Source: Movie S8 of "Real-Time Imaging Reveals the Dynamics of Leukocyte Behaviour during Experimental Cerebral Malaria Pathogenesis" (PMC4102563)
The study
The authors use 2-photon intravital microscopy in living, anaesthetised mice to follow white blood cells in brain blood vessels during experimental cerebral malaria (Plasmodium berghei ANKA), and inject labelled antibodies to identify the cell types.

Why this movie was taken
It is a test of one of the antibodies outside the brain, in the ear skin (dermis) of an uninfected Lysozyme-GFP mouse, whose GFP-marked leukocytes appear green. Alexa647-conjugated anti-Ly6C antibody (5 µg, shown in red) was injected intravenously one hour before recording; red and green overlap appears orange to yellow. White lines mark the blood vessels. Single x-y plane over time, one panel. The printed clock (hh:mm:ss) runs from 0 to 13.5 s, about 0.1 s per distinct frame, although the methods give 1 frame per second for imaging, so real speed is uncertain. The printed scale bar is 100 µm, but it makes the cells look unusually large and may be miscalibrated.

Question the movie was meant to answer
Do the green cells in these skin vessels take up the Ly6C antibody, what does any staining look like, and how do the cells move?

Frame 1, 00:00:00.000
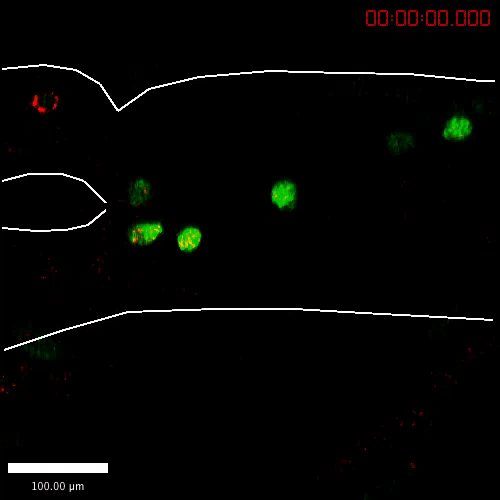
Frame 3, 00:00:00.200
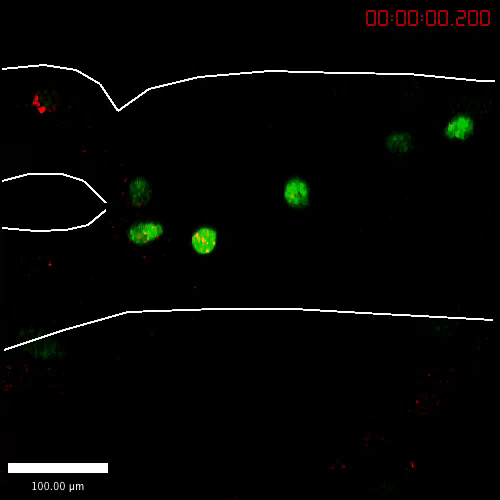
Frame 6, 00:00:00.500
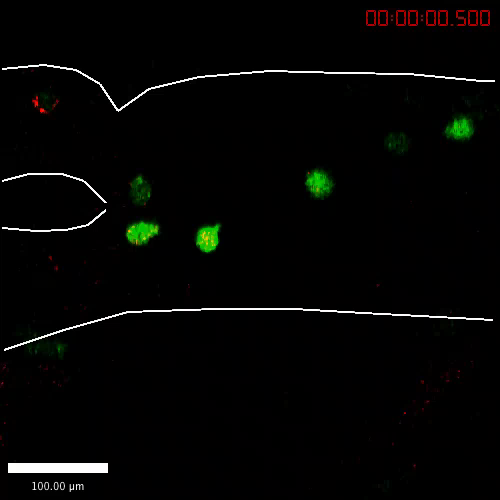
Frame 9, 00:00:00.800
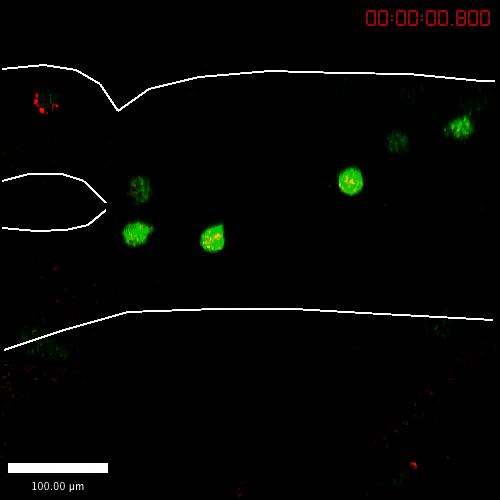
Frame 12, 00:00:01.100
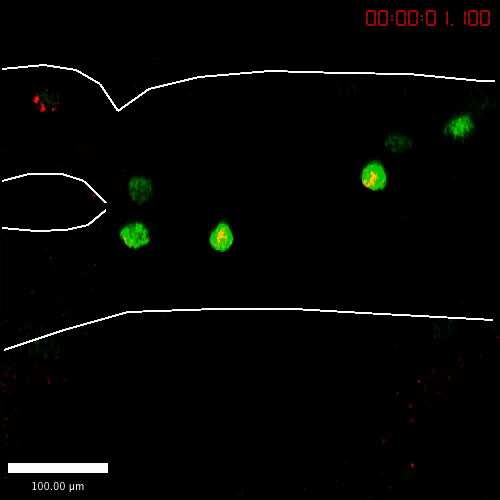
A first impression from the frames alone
Ly6C visibility on rollers seems to depend on where they are in the vessel. Seen: the leader shows little Ly6C in mid-trunk (frames 1-6) and much farther downstream (9-24). The Ly6C-patched cell is labelled near the branch point, nearly unlabelled in mid-trunk (28-51), and strongly labelled downstream (60-62). The Ly6C-rich cell is strong near the branches, almost unlabelled in mid-trunk (112-120), and partly labelled downstream (124-128). GFP is often dim or fuzzy in the same middle zone. The overlap is imperfect: near one downstream position the patched cell is bright at frame 60 but the rich cell is weak at 120, and the patched cell's GFP recovers by 47-51 before its Ly6C does. Inference: a curved vessel floor may carry cells out of the plane, or overlying tissue may attenuate the dye signal. Random turning of each cell would not produce a shared zone. This bears directly on the antibody test, since a cell can look negative because of its location.

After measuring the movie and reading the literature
Antibody label fades at shared vessel positions
Three of three tracked white blood cells rolling through a mouse skin vessel looked nearly free of antibody label in one stretch and labelled beyond it, probably because a single imaged plane catches them at different depths and not because the cells change.

The mechanism is untested: no z-stack or wall dye exists for this field. What follows is a measured effect and an inferred cause.

Leukocytes rolling in this skin vessel carry patches of anti-Ly6C. The first reader thought the patches fade in one stretch and return downstream. That is correct for 3 of 3 bright rollers, with the caveat that only 2 were seen before entering. The file is a 136-frame clip played twice. Median red in mid-trunk is 6,550, 3,200 and 2,300 for the leader, patched and rich cells, against 33,800, 16,400 and 12,200 downstream. The two cells that enter darken at nearly the same position although one spends about 28 frames dark and the other about 10. Profiles agree between cells (mean r 0.73, shift p 0.012). Four of five resident cells keep 87-95% of their red at those times; the fifth was in steady decline. So place, not time, sets the loss. No further bright roller crossed the zone, so the proposed refutation could not be tried.

Green dims in the same zone, by display values that are saturated. Red is clipped to black, so shared dimming removes it first. The antibody is not lost, because it reappears.

A related effect occurs in the Ly6G movie: 16 of 16 labelled tracks lose red past one position, and a boundary chosen on half the tracks held in 7 of 7 and 10 of 10 on the other halves. But it is a one-way loss and green does not fall. The isotype movie has no specific red to lose.

I favour geometry: the wall carries cells through a fixed plane at different depths. Rings and discs of red in the Ly6G movie fit this. Against it, the cell outline barely shrinks while green halves, which also suits attenuation by overlying tissue, and ring shape shows no steady trend along the vessel. Rotation may explain why two cells differ at one spot downstream. Fading of the dye, seen in resident cells, may explain why the richest cell never fully recovers.

In the passages and figure read, the paper says only that these cells are positive; Figure 3E is one still. Its 30 µm bar suggests the movie's bar is mislabelled. The group's protocol paper already concedes that single-plane tracking loses information from adjoining planes.

Verdict: a real, measured imaging artefact of a known class, in two fields. Positives remain positive; a roller seen once and scored negative may be labelled.

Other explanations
1. Overlying tissue dims excitation and display clipping removes weak red first (0.2). For: unchanged outline, halved green. Against: left-right brightness asymmetry shows no clean leading-edge recovery on exit; S9 loses red without green; an absorber such as blood or melanin should hit green emission more than far red (established knowledge).
2. Rotation of patchily labelled cells (0.12 as main cause; probably contributes). For: punctate label; very different red in two cells at the same place (x 360); rotation of rolling cells is documented. Against: shared zone. The dark run (100-140 px) exceeds one turn of a rigid rolling cell (75-95 px), unless it slides (inference). With 3 cells, chance alignment is p 0.012.
3. Bleaching or label loss. Against as cause: red returns about 5-fold or more. For as contributor: weak recovery of the rich cell and falling red in resident cells.
4. Whole-field focus change. Against: 4 of 5 resident cells keep 87-95% of red.
5. Uneven red detection across the field. Against in S8: trunk background red is 0.30-0.46 from x 150 to 500. Possible in part in S9, where lumen background falls from 1.9 to 1.2 left to right, far less than the 6-fold cell loss; isotype red also drifts from 11.7 to 8.9 across S7.

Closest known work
Nearest: PMC3539661 (opened by keyword), the protocol paper for this imaging model. It says rolling cells can be tracked by scanning a single Z plane, that information from adjoining planes is lost, and that this can augment respiratory 'bobbing'. Same: single-plane limitation. Differs: brain, and nothing on antibody positivity in the passages read. Left as new: only the measurement that the same cells change from labelled to nearly unlabelled at a fixed position (3 cells in S8, 16 tracks in S9).
PMC7187339 (opened by keyword): review; axial displacements can mislead analysis. Same class; no fixed-position loss of a surface label in passages read.
PMC5349612 (opened by keyword): rotation tracking of rolling HL-60 cells in vitro; supports the rotation rival.
PMC8302578 (not opened; abstract opening): Ly6G in skin infection; a different subject.
Eight searches returned no paper reporting this effect; they match titles and abstracts only.

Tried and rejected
Movie-wide dimming or focus change: 4 of 5 resident cells do not dip in those windows. Bleaching as cause: red recovers. Moving-edge shadow: asymmetry gave no clean edge. Occluder band in the time-averaged image: none seen. Half-max diameter as proof of smaller sections: dropped, since its fixed threshold falls with brightness. Wrong resident-cell coordinates in a check (S2, S3, S4, top-left) were redone in a check. Within-cell red-green p values are not used because frames are autocorrelated. In S9, red did not rise consistently from the upstream end to the middle (fell in 7 of 16 labelled tracks).

